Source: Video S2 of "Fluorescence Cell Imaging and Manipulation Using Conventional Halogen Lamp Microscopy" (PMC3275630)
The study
The authors build a filter adapter that lets an ordinary transmission microscope with a halogen lamp excite fluorescent dyes, and test it on embryos, sorted cells and oocytes used for cloning by somatic cell nuclear transfer. An adjustable diaphragm around the excitation filter lets some light leak past, so bright field and fluorescence can be viewed together.

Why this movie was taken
It shows the system applied to enucleation (removal of the metaphase II chromosomes) of bovine oocytes, whose cytoplasm contains dark lipid droplets. For this procedure, oocytes are injected with a phycoerythrin-labelled antibody against histone H3 phosphorylated on serine 10, a mark of M-phase chromosomes; excitation is 480-555 nm and the barrier filter 580 nm. In bovine oocytes the method is to push the chromosomes out through the zona pellucida with micromanipulation tools. Single colour view; the file has no descriptive caption, and frame interval, playback speed and scale are not given. It is not stated whether the antibody injection itself is included.

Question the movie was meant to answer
What can be seen of the labelled chromosomes in bovine oocytes under this illumination, and what happens to the chromosomes and the cytoplasm during manipulation?

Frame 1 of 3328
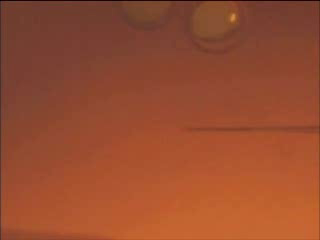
A mature bovine oocyte is a single large cell paused at metaphase II: cytostatic factor keeps CDK1-cyclin B active, and the chromosomes stay condensed on a spindle anchored under the cortex, usually near the first polar body. Outside the plasma membrane lie the perivitelline space and the glycoprotein zona pellucida. Lipid droplets scatter and absorb light, so the spindle cannot normally be seen in bovine oocytes. The phycoerythrin-labelled antibody gets round this by binding histone H3 phosphorylated on serine 10, placed there by Aurora kinases during M phase. The experiment asks whether that label can guide removal of the maternal chromosomes, leaving a cytoplast to receive a donor nucleus.

At present the oocytes are not being manipulated. One is whole within its zona, separated from it by a clear perivitelline crescent, and a second lies partly out of view, while a fine tool waits apart from both. The whole oocyte carries one compact bright spot near its margin, as expected if labelled chromosomes sit at the cortex in an M-phase-arrested egg. Its position alone cannot exclude polar-body chromatin or pooled antibody. The rest of the cytoplasm shows only an even, weak glow, probably mostly leaked transmitted light.

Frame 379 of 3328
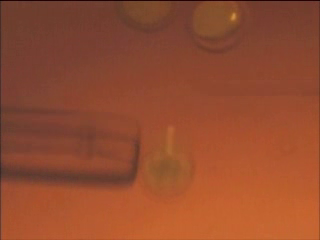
A third oocyte has been brought in beside the holding pipette and is being rolled into position, while its zona remains unpierced as far as can be seen. It too has a single bright phospho-H3 focus at the cortex, which supports reading the signal as condensed M-phase chromosomes at the cell edge, although polar-body chromatin still cannot be excluded. As the pipette lets go and returns, the oocyte turns and the focus moves from its side nearer the pipette to the side facing the waiting oocytes, as expected for chromatin held at the cortex, probably by actin.

The focus is compact when the oocyte is still but becomes a streak reaching past the zona as cell and pipette move quickly together. The pipette smears in the same direction, so the streak is motion smear and not chromosomes being extruded. The cytoplasm is darker centrally with a paler rim, probably because lipid droplets and organelles cluster inward. The untouched neighbour keeps its spot, consistent with continued arrest.

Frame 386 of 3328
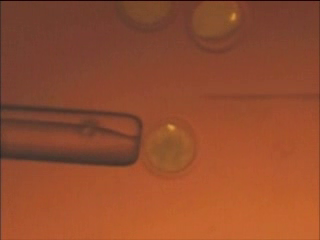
The oocyte has been carried as a whole toward its waiting neighbours, and its labelled chromatin has not been pulled out. The cell and the holding pipette shift together while the neighbours stay almost still, so the zona is probably held by suction at the pipette mouth. Once the cell is still, the phospho-H3 signal is a compact focus just inside the cell edge, and the zona forms an unbroken ring around it. The streak seen during the move was about as long as this displacement and ended where the focus now sits, which confirms that the chromatin itself was not stretched.

The focus rides with the cortex, as expected for anchored metaphase chromosomes, though polar-body chromatin would do the same. It faces the neighbouring oocytes, a position the rolling has given it. The fine tool has not touched the oocyte, so enucleation has not begun.

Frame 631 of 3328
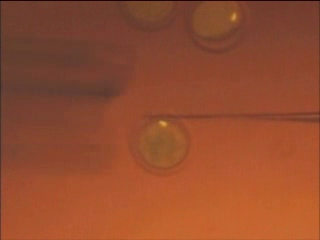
The oocyte's zona has probably been pierced beside the labelled chromatin, the first step toward an opening through which the chromosomes can be pressed out. The fine needle comes down to the zona, advances across the cell margin immediately outside the phospho-H3 focus, and ends with its tip toward the holding pipette. The oocyte shifts slightly as the needle advances. When the pipette then moves quickly away, the oocyte stays by the needle, as expected if suction was released and the needle holds the zona. The needle could still be lying over the zona rather than through it, since this view lacks depth.

The path seems to run through the perivitelline space, sparing the plasma membrane: the cytoplasm stays round, nothing leaks out, and the focus stays compact at the cortex. A chord through the elastic zona would let it be slit by rubbing against the pipette, as is usual in this method. The chromosomes remain inside, so enucleation proper has not happened.

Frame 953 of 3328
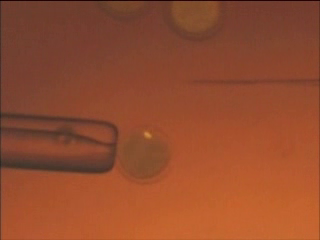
The zona has probably been slit beside the chromosomes, giving them a way out without yet removing them. The pipette side is brought against the needle where it crosses the zona beside the phospho-H3 focus, and the two slide along each other. The oocyte then lies free below the needle, which still extends past it, so the needle probably cut through the bridging zona instead of being pulled back out. The slit itself is not resolved. The cell stays round and its focus compact and cortical, suggesting that plasma membrane and chromatin were spared. A waiting neighbour is jostled as the pipette leaves, and its focus swings round with its cortex.

The needle then moves to the other side of the freed oocyte and very probably pushes it up to the waiting group, its focus smearing along the path. It comes to rest where that neighbour had lain, with its labelled side at or beyond the edge of view, so the missing focus there is not lost chromatin. The pipette then brings in another oocyte from outside, with its own cortical focus.

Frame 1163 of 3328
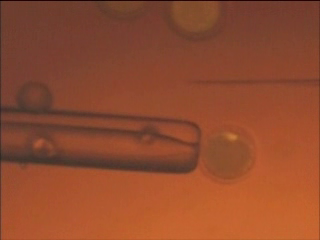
The oocyte is being repositioned with its chromosomes still inside, so no enucleation occurs in this interval. The cell first keeps pace with the retreating pipette, then falls behind when the pipette moves off faster, covering in all about 0.6 of the pipette's distance. Weak suction or fluid drawn toward the mouth could do this, whereas a firmly held zona would not lag. As the pipette returns, the oocyte travels ahead of it across a small gap for about two cell diameters, probably carried by fluid pushed or expelled from the mouth, and ends up close to it again. The needle stays clear of the cell throughout.

The phospho-H3 signal travels with the cell and stays at nearly the same cortical site. It changes from a compact, slanted spot to a dimmer, broader band along the margin. A metaphase plate presenting a different face as the oocyte tilts could do this, but so could focus or residual motion, so it is not evidence of chromosome spreading. The oocyte remains round, with a clear perivitelline gap and no cytoplasm leaking out. The smaller round body beside the pipette moves with the pipette and carries no focus, so it is not extruded chromatin.

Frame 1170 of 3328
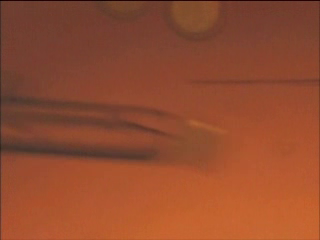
The oocyte is now probably held by suction and carried with its chromosomes still inside, so this is transport and not enucleation. The cell matches the holding pipette's retreat almost exactly, whereas it lagged when the pipette last withdrew fast. This suggests that negative pressure now grips the zona more firmly, although fluid drawn into the mouth could also pull the cell along. The neighbouring oocytes and the needle stay in place, and the needle does not touch the moving cell.

The phospho-H3 focus is drawn into a thin streak along the direction of travel, starting near its previous site and about as long as the displacement, so it is motion smear and not chromatin being stretched or pressed out. Because the streak stays narrow, its source is probably still a small, condensed chromosome mass riding at the cortex, which argues against real spreading behind the earlier band. The blur hides the zona and membrane, so their integrity cannot be judged here.

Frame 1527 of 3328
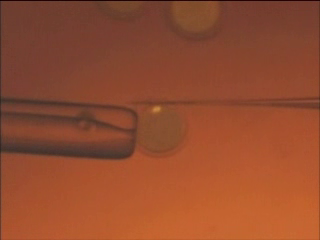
The oocyte's zona has probably been pierced beside the labelled chromatin, preparing an exit for the chromosomes, which remain inside. The cell first rests at the pipette mouth while the needle lines up with the perivitelline gap over the phospho-H3 focus. The needle then crosses just outside the focus and passes the far side of the cell. As the needle shifts outward, the oocyte slides after it along the nearly stationary pipette mouth and the focus turns toward the pipette. This coupling suggests that the needle has caught the zona and is not merely lying over it, and that the cell is turning as a whole.

The cytoplasm stays round, without visible leakage, and the focus stays compact and cortical, so the plasma membrane was probably spared. This compactness again argues that the earlier band was not real spreading. The piercing step is being repeated because this is very probably a second oocyte, brought in by the pipette after the first had been slit and pushed aside.

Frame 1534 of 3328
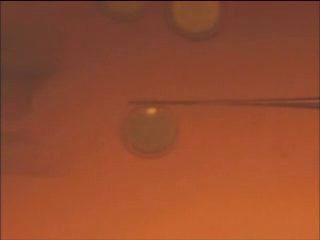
The oocyte is now probably held by the needle through its zona, with its chromosomes still inside, so this is a release from the pipette and not enucleation. As the holding pipette withdraws quickly, the cell follows for about a fifth of its diameter, then nearly stops while the pipette continues. The first movement probably comes from residual suction or fluid drag. Being left behind proves little, since this oocyte also lagged behind a fast-withdrawn pipette earlier, with no needle touching it.

The turning says more: the phospho-H3 focus, next to the needle, moves less than half as far as the cell centre, so the body swings beneath a restrained needle side. This fits a needle caught in the zona, though friction against its surface could do the same. The focus turns with the cortex and stays compact, as expected of anchored chromatin. The cytoplasm remains round without visible leakage, and the needle still spans the zona, so no slit has yet freed the cell.

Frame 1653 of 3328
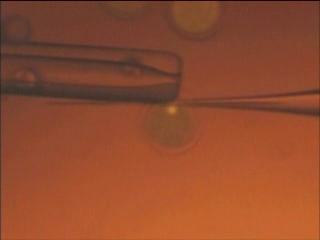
The oocyte's zona is probably now being slit beside the labelled chromatin, while the chromosomes remain inside. The holding pipette returns and presses its side onto the needle where it crosses the zona, trapping that strip of glycoprotein between glass and needle. The needle then advances well past the cell as the pipette shifts the opposite way. This opposed sliding should concentrate shear on the bridging zona. The oocyte drifts with the pipette, against the needle's advance, so the needle is probably sliding through the zona or across its surface and not gripping the cell firmly.

The phospho-H3 focus stays compact at the cortex, now nearer the needle, and the cytoplasm appears slightly tapered toward it. Pressure on the zona there could deform the cortex, though tilt or defocus could give the same outline. No cytoplasm or labelled chromatin emerges. The needle still spans the margin and no gap is resolved, so the cut cannot yet be called complete.

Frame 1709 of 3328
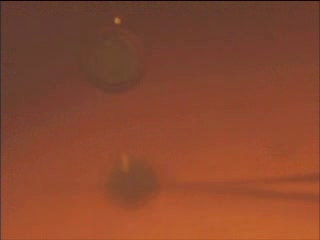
The needle has probably finished slitting the zona beside the labelled chromatin, because the oocyte is no longer tethered at that point. While pipette and needle rub together, the phospho-H3 focus stays next to the needle. Once the pipette withdraws, the focus lies about a quarter turn away, facing away from the pipette, and broader, probably from tilt or defocus. A zona still skewered beside the chromosomes should resist that turn, although the cytoplasm could have rotated inside it. The cell stays round, with no visible leakage.

The scene then changes abruptly, perhaps through a stage move or an edit. A cell near the needle, perhaps the same one, carries its signal as a streak, probably motion smear. Another oocyte has a compact phospho-H3 spot just outside its zona and none visible within. This is the first sign of expelled M-phase chromosomes: a polar body would normally lie inside the zona. Extrusion itself was not seen, so stray labelled material or hidden chromatin inside the dark cytoplasm remains possible.

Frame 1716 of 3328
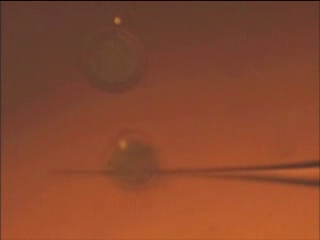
The oocyte is probably being carried by the needle toward its neighbour, with its labelled chromatin still inside, so this is transport and not enucleation. Cell and needle shift together while the neighbour stays in place, and no holding pipette is in view. The needle spans the cell and emerges on the far side, so it could have caught the zona, although dragging it by friction from above or below would look similar. If this is the cell treated before, its release from the needle, inferred from the quarter turn, is now less certain.

As the motion slows, the phospho-H3 streak shortens to a compact focus at the cytoplasm's edge, beneath a clear perivitelline gap, confirming motion smear. The focus lies well away from the needle, so a slit along the needle's present path would not open beside it.

The neighbour's signal stays just outside its zona, with none visible within, even in this steadier view. This supports expelled chromosomes, perhaps stuck to the zona or settled nearby, without excluding stray label.

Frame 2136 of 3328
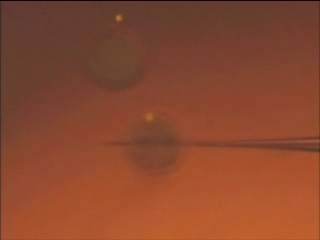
The oocyte is probably being pressed repeatedly to start squeezing out its chromosomes, but its labelled chromatin is still inside the zona. The needle first passes freely from one side of the cell to the other without a tug at the zona, so it is probably not threaded through this zona and was lying over or under the cell.

The needle is then laid across the oocyte and moved off it several times, shifting the cell about. In one such bout the cell blurs and the phospho-H3 focus dims strongly, then recovers, so this is a focal change and not loss of the mark. In this method, pressing an oocyte from above raises its internal pressure and forces cortical cytoplasm and chromosomes out through the slit.

In the last bout the needle stays across mid-cell. The focus moves from just inside the cytoplasm's edge, about 0.9 of its radius, to just beyond it, about 1.1, and the outline widens by roughly 5%. This fits flattening with an early bulge, though tilt or defocus could add to it. No slit or leakage is resolved. The neighbour keeps its label outside, as before.

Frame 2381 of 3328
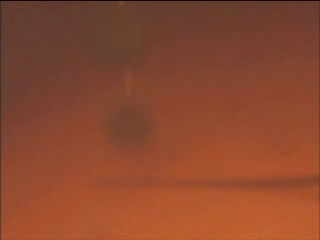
The oocyte's labelled chromatin is now very probably pushed out through the zona, the enucleation step itself. With the needle lying across the cell, the outline is about 10% wider than before pressing, and the phospho-H3 focus first stays at the cytoplasm's edge while cell and needle shift together. It then moves outward over about 20 frames, from roughly 1.2 to 1.5 cytoplasmic radii, until a gap separates it from the cytoplasm and it lies at or beyond the zona. The cytoplasm becomes slightly pointed toward it. Pressure probably forced a small cortical piece through the slit, carrying the anchored chromosomes. Tilt is less likely, because rotation could not carry a cortical focus beyond the cell's edge.

The focus stays outside and compact after the needle leaves, so this is not a bulge that springs back. The cytoplasm rounds up to its earlier width without obvious leakage, suggesting the membrane pinched or resealed, though this is unresolved. Polar-body chromatin could be in the expelled spot, and unlabelled remnants cannot be excluded.

The neighbour's matching arrangement now more strongly suggests prior enucleation. Finally, both oocytes shift together while the needle stays put, so the streaked foci reflect stage motion, not chromatin stretching.

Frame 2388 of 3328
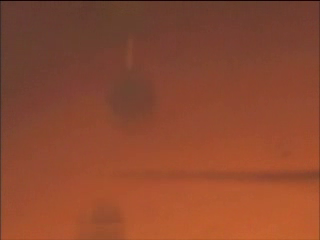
The treated oocyte is only being carried along, with its labelled chromatin still outside the cytoplasm, so nothing new has happened to the cell. It moves by a bit more than half its diameter, the neighbour largely leaves view the same way, and the needle shifts far less. This again points to stage movement.

The phospho-H3 signal keeps its place beside the oocyte and is still a streak along the travel direction, about as long as the displacement, so it is motion smear. Its persistence off the cytoplasm supports the reading that the chromosomes have not slipped back in. Moving together does not show that the expelled piece is still attached to the zona, since material resting on the dish would travel equally.

A dark body with a paler surround enters from the opposite side, probably another oocyte. It shows no focus, but blur and its partial view prevent judging whether it still holds labelled chromosomes.

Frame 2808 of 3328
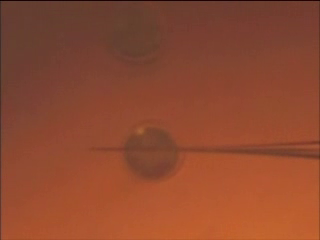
A different oocyte, probably the body that was entering view before, is now being set up for squeezing, with its labelled chromatin still at the cortex. Once sharp, it shows a compact phospho-H3 focus, so the absence of a focus in the earlier view came from blur and partial view. The needle comes to lie across the middle of the cell, and the focus first turns to face squarely away from it, then partly back, staying cortical. This suggests the operator is rolling the cell to orient the chromosomes toward the intended exit.

Late in the interval the needle becomes visible across the cytoplasm, which looks slightly wider. Pressure from above could flatten the cell this way, but a focal shift could too. The focus sits close to the cytoplasm's edge with no gap beneath it, so expulsion has not occurred; no slit or leakage is resolved.

The oocyte treated before shows no focus in its visible part, consistent with enucleation, though the side that carried its expelled label is out of view.

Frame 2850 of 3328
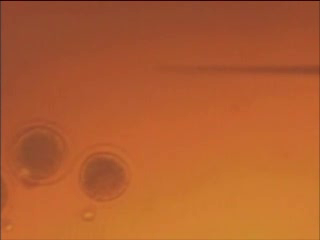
The oocyte is enucleated here: pressure from the needle drives a small bud of cytoplasm out through the zona, carrying the labelled chromosomes with it. The phospho-H3 focus first stays at the cortex, then crosses the zona abruptly, and a dark, rounded bud joined to the cell by a narrow neck appears with the label at its outer end. The leading label fits cortically anchored chromosomes leaving first, with lipid-rich cytoplasm behind. The neck implies a narrow opening, the best evidence yet for a slit. The bud then rounds up but is not seen to separate. It is roughly a quarter to a third of the cell's diameter, so only a few per cent of the cytoplasm is lost, and no label remains visible inside.

The view then jumps to other oocytes, or the same ones moved. One has a separate labelled body outside its zona, probably a detached karyoplast. Its neighbour's signal lies at the cytoplasm's edge, apparently within the zona, so its enucleation is uncertain.

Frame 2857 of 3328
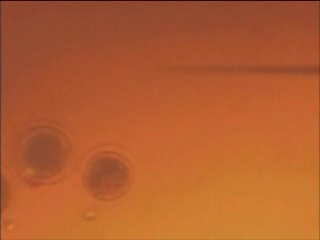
The oocytes are only being carried along, and nothing new happens to their chromatin. Both cells, their labelled spots and the cell at the edge of view shift the same way by roughly a tenth of a cell diameter while the needle stays put, so this is probably stage movement starting. The separate phospho-H3 body keeps its place beside its oocyte, with a clear gap and no visible bridge, supporting a detached karyoplast. Its phosphorylation mark, or at least the bound antibody, persists outside the cell. Its slightly smaller shift gives no sign of tethering, but blur and image timing make that weak evidence.

The neighbour's signal stays at its cytoplasm's edge, and a darker patch at the zona just beyond it travels with the cell. This could be cytoplasm pushed through a slit, but no neck is resolved and zona distortion is possible, so its enucleation remains uncertain. Another labelled spot near the partly hidden cell may be a third expelled piece.

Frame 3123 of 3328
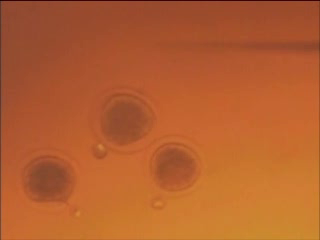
The middle oocyte is now enucleated: its phospho-H3-labelled chromosomes pass through the zona into the dark bud outside, which then separates as a small round karyoplast. This settles the earlier doubt: the dark patch at its zona was extruded cytoplasm, with the chromatin still behind it. While the needle lies against or across the cell, the label at first stays at the cytoplasm's edge. The oocyte then shifts by nearly half its diameter with the needle, away from the bud, and the label, following only a little over half as far, is left outside. Traction on a bud that lags behind, perhaps together with pressure, probably completed the passage.

Here lipid-rich cytoplasm led and chromosomes followed, the reverse of the earlier extrusion, probably because the slit lay slightly off the spindle. The karyoplast rounds up and a gap opens, suggesting membrane resealing on both sides. It is about 30% of the cell's diameter, so roughly 3% of its volume.

The third oocyte has a label outside too, joined to its flattened margin by a thin thread, probably a stretched cytoplasmic bridge. No label remains visible inside any of the three.

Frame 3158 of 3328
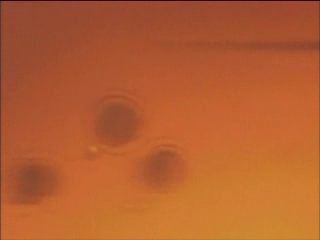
Nothing visibly changes in the oocytes: all three are carried one way, pause, then start back, each with its phospho-H3-labelled chromatin still outside. They travel about 0.7 of a cell diameter on the way out while the needle stays put, which again points to stage movement. In the steadier views the labelled bodies have kept their distances from their oocytes, and no label reappears inside the cytoplasm. The chromosomes therefore have not slipped back, although out-of-focus remnants cannot be excluded.

The middle cell's karyoplast remains round and separate, without obvious leakage from either part, supporting resealed membranes. The third oocyte keeps its flattened margin and nearby label, but its fine thread is too poorly resolved to say whether the bridge persists.

On the return the labels fade and smear along the travel direction, and cells and labels appear displaced by unequal amounts; this is probably motion blur and image timing, not loss of phosphorylation or karyoplasts drifting away. Moving with the stage does not test attachment to the zona.

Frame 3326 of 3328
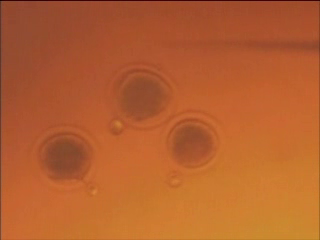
The three oocytes end the movie as probable cytoplasts, each with its phospho-H3-labelled chromosomes outside the zona. Once the stage settles and the view sharpens, each label lies within a small rounded body, so the chromosomes probably left inside a membrane-bounded karyoplast and not as naked chromatin. Each body is roughly a quarter of its oocyte's cytoplasmic diameter, a loss of about 2% of the volume. The bodies keep their spacing as the cells shift together, with no compact label visible inside the cytoplasm.

The third oocyte still has a thin thread running from the end of its flattened margin to its karyoplast, settling the earlier doubt about whether the thread persisted. It is probably a stretched cytoplasmic bridge, so that membrane separation may be incomplete; the other two show no bridge.

The cytoplasm stays compact without obvious leakage, suggesting sealed membranes. Such cytoplasts retain the maternal factors needed to remodel a donor nucleus, but this movie does not test their competence or exclude unlabelled or hidden chromosome remnants.

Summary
A metaphase II oocyte holds its condensed chromosomes beneath the cortex, so expelling a small cortical bud can remove them. Antibody to phospho-H3 marks these chromosomes despite the dark, lipid-rich cytoplasm. Only frame numbers give timing, because the interval is unknown.

From frame 1, each clearly seen label is a compact cortical focus that turns with its oocyte. The needle then probably pierces the zona beside the focus, and rubbing against the holding pipette probably slits it, although no slit is resolved. This is done in one oocyte (386–883), which is very probably pushed back to the waiting group, and then in a second (943–1709). By 1709 another oocyte already has label outside.

After repeated pressing (1716–2136), needle pressure very probably expels one oocyte's label (2136–2381). Two later expulsions are clearer: a labelled bud emerges through a narrow neck (2808–2850), and chromosomes enter an already extruded bud that separates as the oocyte is shifted away from it (2857–3123). Identities across the scene changes are uncertain. By 3326 three oocytes without visible internal label lie beside small labelled bodies, probably karyoplasts; one has a flattened margin and retains a thin thread.

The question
The movie answers this partly. It clearly shows one compact phospho-H3 focus at an oocyte's cortex (frames 1, 1163, 2808), but not individual chromosomes or the spindle. Label leaves while the needle is on the cell at 2136–2381, 2808–2850 and 2857–3123, taking a little cytoplasm in the latter two; frame 3326 shows three labels outside. In the first expulsion the cytoplasm widens about 10% under the needle, points toward the leaving label, then rounds up. No obvious leakage is seen, suggesting sealed membranes.

Streaks during fast movement are motion smear, not stretched chromosomes. The slits, membrane sealing and any polar-body contribution remain unresolved, as do hidden chromosome remnants. Antibody injection was not seen, and developmental competence was not tested.

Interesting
1. Label persists in the expelled bodies (2381, 3326). They may retain M-phase kinase activity, or bound antibody may protect or simply outlast the phosphate. Persistence is clear; its cause is unknown. Fix karyoplasts at intervals without prior antibody injection, stain for phospho-H3 and cyclin B, and compare with injected ones.

2. Label led the bud in one extrusion (2850), and probably in an earlier one (2257–2281), whereas dark cytoplasm preceded it in another (2857–3123). Slit position relative to the spindle may set this order and how much cytoplasm is lost. I am fairly sure of the order but unsure of the cause. Vary the slit-to-chromosome distance and measure karyoplast volume.

3. One flattened oocyte margin is linked to its labelled body by a thin thread (3123, 3326). This could be an unsealed cytoplasmic bridge, membrane tether or zona strand. The thread is visible; its nature is a guess. A membrane dye and cytoplasmic dye transfer, with photobleaching, would distinguish these, and actin staining could show whether cortex spans it.

